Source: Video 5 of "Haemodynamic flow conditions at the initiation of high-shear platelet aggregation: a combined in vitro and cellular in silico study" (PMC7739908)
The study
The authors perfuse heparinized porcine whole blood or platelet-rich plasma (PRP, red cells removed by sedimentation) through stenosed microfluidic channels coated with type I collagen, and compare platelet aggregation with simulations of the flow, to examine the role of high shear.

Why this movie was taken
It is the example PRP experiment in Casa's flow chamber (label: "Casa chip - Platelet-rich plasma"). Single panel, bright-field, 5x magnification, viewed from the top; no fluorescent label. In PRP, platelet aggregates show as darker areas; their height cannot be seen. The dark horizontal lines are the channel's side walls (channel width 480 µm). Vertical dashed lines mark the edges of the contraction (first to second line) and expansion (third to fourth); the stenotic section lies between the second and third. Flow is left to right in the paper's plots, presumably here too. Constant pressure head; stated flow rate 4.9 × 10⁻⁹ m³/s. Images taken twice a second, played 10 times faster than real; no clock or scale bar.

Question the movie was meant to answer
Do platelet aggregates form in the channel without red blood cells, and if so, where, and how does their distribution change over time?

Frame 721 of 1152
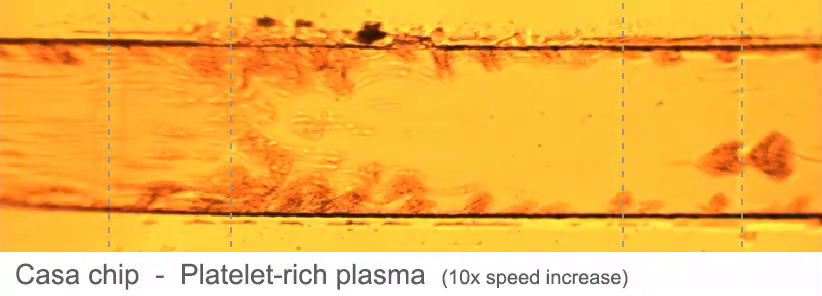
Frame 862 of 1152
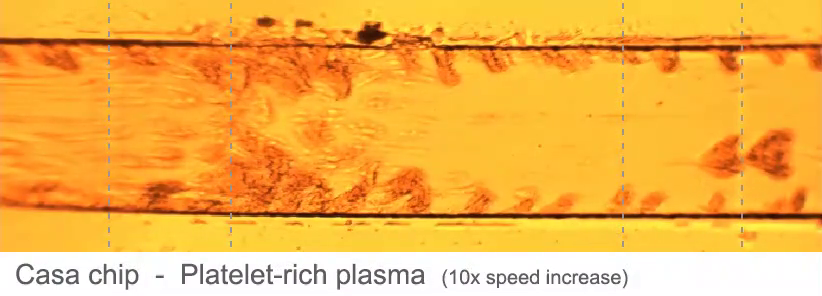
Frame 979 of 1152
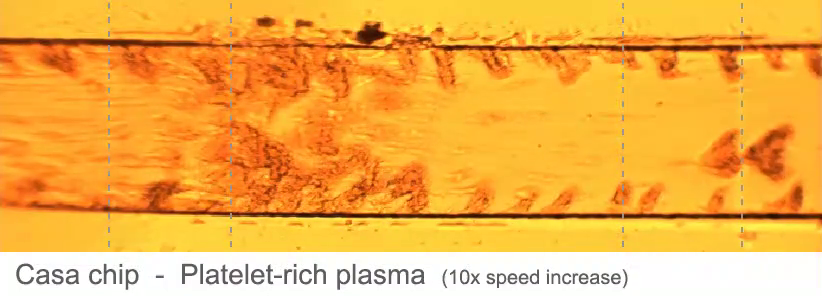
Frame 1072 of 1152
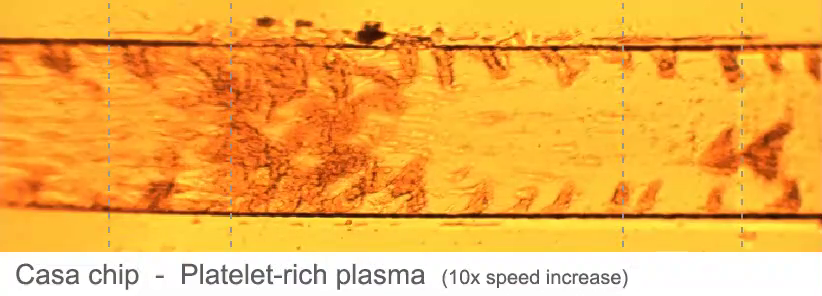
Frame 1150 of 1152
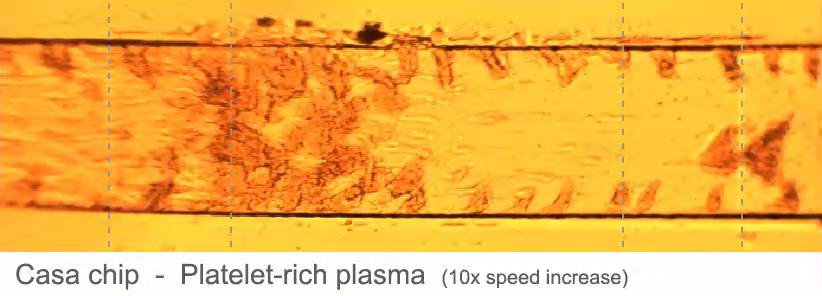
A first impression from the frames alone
Separate wall mounds first lie along the flow, then stand across it before flow visibly collapses, so they may act as drag gauges. Seen: discrete platelet mounds line both walls. They lie low and along the flow around frames 690-821. By about 979-1018 many are narrower, crisper and stand across the flow, with little gain in area. Slow, resolvable specks that show collapsed flow appear only around frames 1045-1070. Inference: drag on the mounds may already be falling as the entrance narrows, or the mounds may stiffen by actomyosin contraction. Earlier work with this kind of chip reports similar spaced mounds, but the cause of the spacing and the timing of the change in posture relative to flow loss are open.

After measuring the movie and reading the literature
Wall clumps of platelets rise before flow stops
Nine of eleven measured platelet mounds on the side walls of one channel turned from lying along the flow towards standing across it before the flow visibly collapsed, but the same group had already described this rising in a companion paper.

What could not be tested comes first. Flow was not measured before its visible collapse, and there is no constant-flow run or myosin block. The cause of the turning is therefore open.

In this platelet-rich plasma run, separate platelet mounds line both side walls. Of 11 mounds measured, 9 turn by more than 20 degrees before frame 1045: all five on the lower wall and four of six on the upper. The exceptions are a broad merged mound and one already steep. The five lower mounds go from 4-36 to 45-68 degrees, so most remain tilted downstream. The lower-wall result holds at four segmentation thresholds, though mound B is threshold-sensitive. Resolvable drifting specks appear from about frame 1049 and peak near 1077. The order given by the first reader is right, with one clear exception: U5 turns another 13-17 degrees during the collapse. C continues at its earlier pace for that interval and then stops.

'Little gain in area' is wrong from frame 691, when four of five lower mounds grow 1.4- to 3-fold. It is closer to right after 855, with changes of -22 to +31%.

Growth and passive rotation were compared with a rotated-outline sham. Early on, 691-855, growth fits better in three of five lower mounds; later, 855-1017, in only two of five. Mound F turns early without gaining area, and B later turns mainly by losing material. Texture moves mainly outward, while some downstream sides retreat by 4-12 px. The picture is early outward growth plus later retraction, in shares that vary by mound. The drag-gauge idea is weakened, because most mounds show no step at collapse, but it is not excluded: streak contrast rises from about frame 640, as falling flow would give.

In Video 3 one measured mound also stands up, about half before and half with or after collapse, partly without area gain. Whole-blood movies cannot test this.

The source paper notes side-wall starts and shows tilted mounds in Fig. 10b; I found no account of turning there. The companion paper PMC7596481 gives one: the mountains grow along the flow, rise as flow starts to slow, contract a bit and end perpendicular. It also names contraction and lost drag as candidate causes of shrinkage. The finding is real but already known. Only the timing and the growth/loss measurements are added here.

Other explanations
1. Elastic un-bending as drag falls (first reader's drag gauge): about 20% as main cause. For: F and late B turn by loss more than gain; U5 turns 13-17 degrees during collapse; the Video 3 mound turns 35 to 45 degrees at 681-701 without area gain. Against: 4 of 5 lower mounds change 3 degrees or less at collapse and C keeps its previous pace; the far mound's retreat shows no step. If drag was already small by 1045, this evidence weakens.
2. Actomyosin contraction: about 20% as main cause, likely a contributor. For: crisper, darker texture; downstream retreat; far mound about 44 um in about 137 s (about 19 um/min if frames are 0.5 s apart). Against: that exceeds the published 4-8 um/min; area mostly rises; no inhibitor. The companion paper leaves contraction versus lost drag open.
3. Artefact: about 5%. Debris fixed to 0.2 px; no duplicate frames; turning survives four thresholds. Merging of streaks may inflate B, and image clearing may add to 'crisper'. The view is a 2D projection.

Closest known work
PMC7596481 (opened; van Rooij et al., Sci Rep 2020; same group, both chips, porcine PRP on collagen). It states that the mountain-like wall aggregates 'started to grow in the direction of flow, however, when the flow starts to slow down, they raise up into the channel and seem to contract a bit', ending perpendicular to flow (its Fig. 4a). It also gives spacing 152 um, cross-flow width 98 um, base width 65 um, downstream-biased shrinkage of 4-8 um/min, and both candidate causes: actomyosin contraction and an elastic response to lost drag. Same: phenomenon, system, order of events, candidate mechanisms. Left as new: only angle-against-time measurements and the growth/loss split, which I did not find in the parts read; its figures and videos could not be viewed.
PMC9192180 and PMC6499828 (not opened; abstract openings): clot contraction after flow stop, and clot mechanics under shear; neither opening mentions wall mounds.

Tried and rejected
Streak autocorrelation as a speedometer: dominated by compression noise until late. Mound A: angle unstable, merges with neighbours. First upper-wall segmentation failed because the saved crop began too low (NaN in a check, empty masks); redone from full frames. Combined-outline test without a sham was too generous to growth, since rotation also moves the combined angle; replaced by the sham comparison, which weakened the growth claim. Optical flow over 757-887 mixes growth with displacement. My first draft said mounds barely change at collapse; C and U5 contradict that as a general claim.

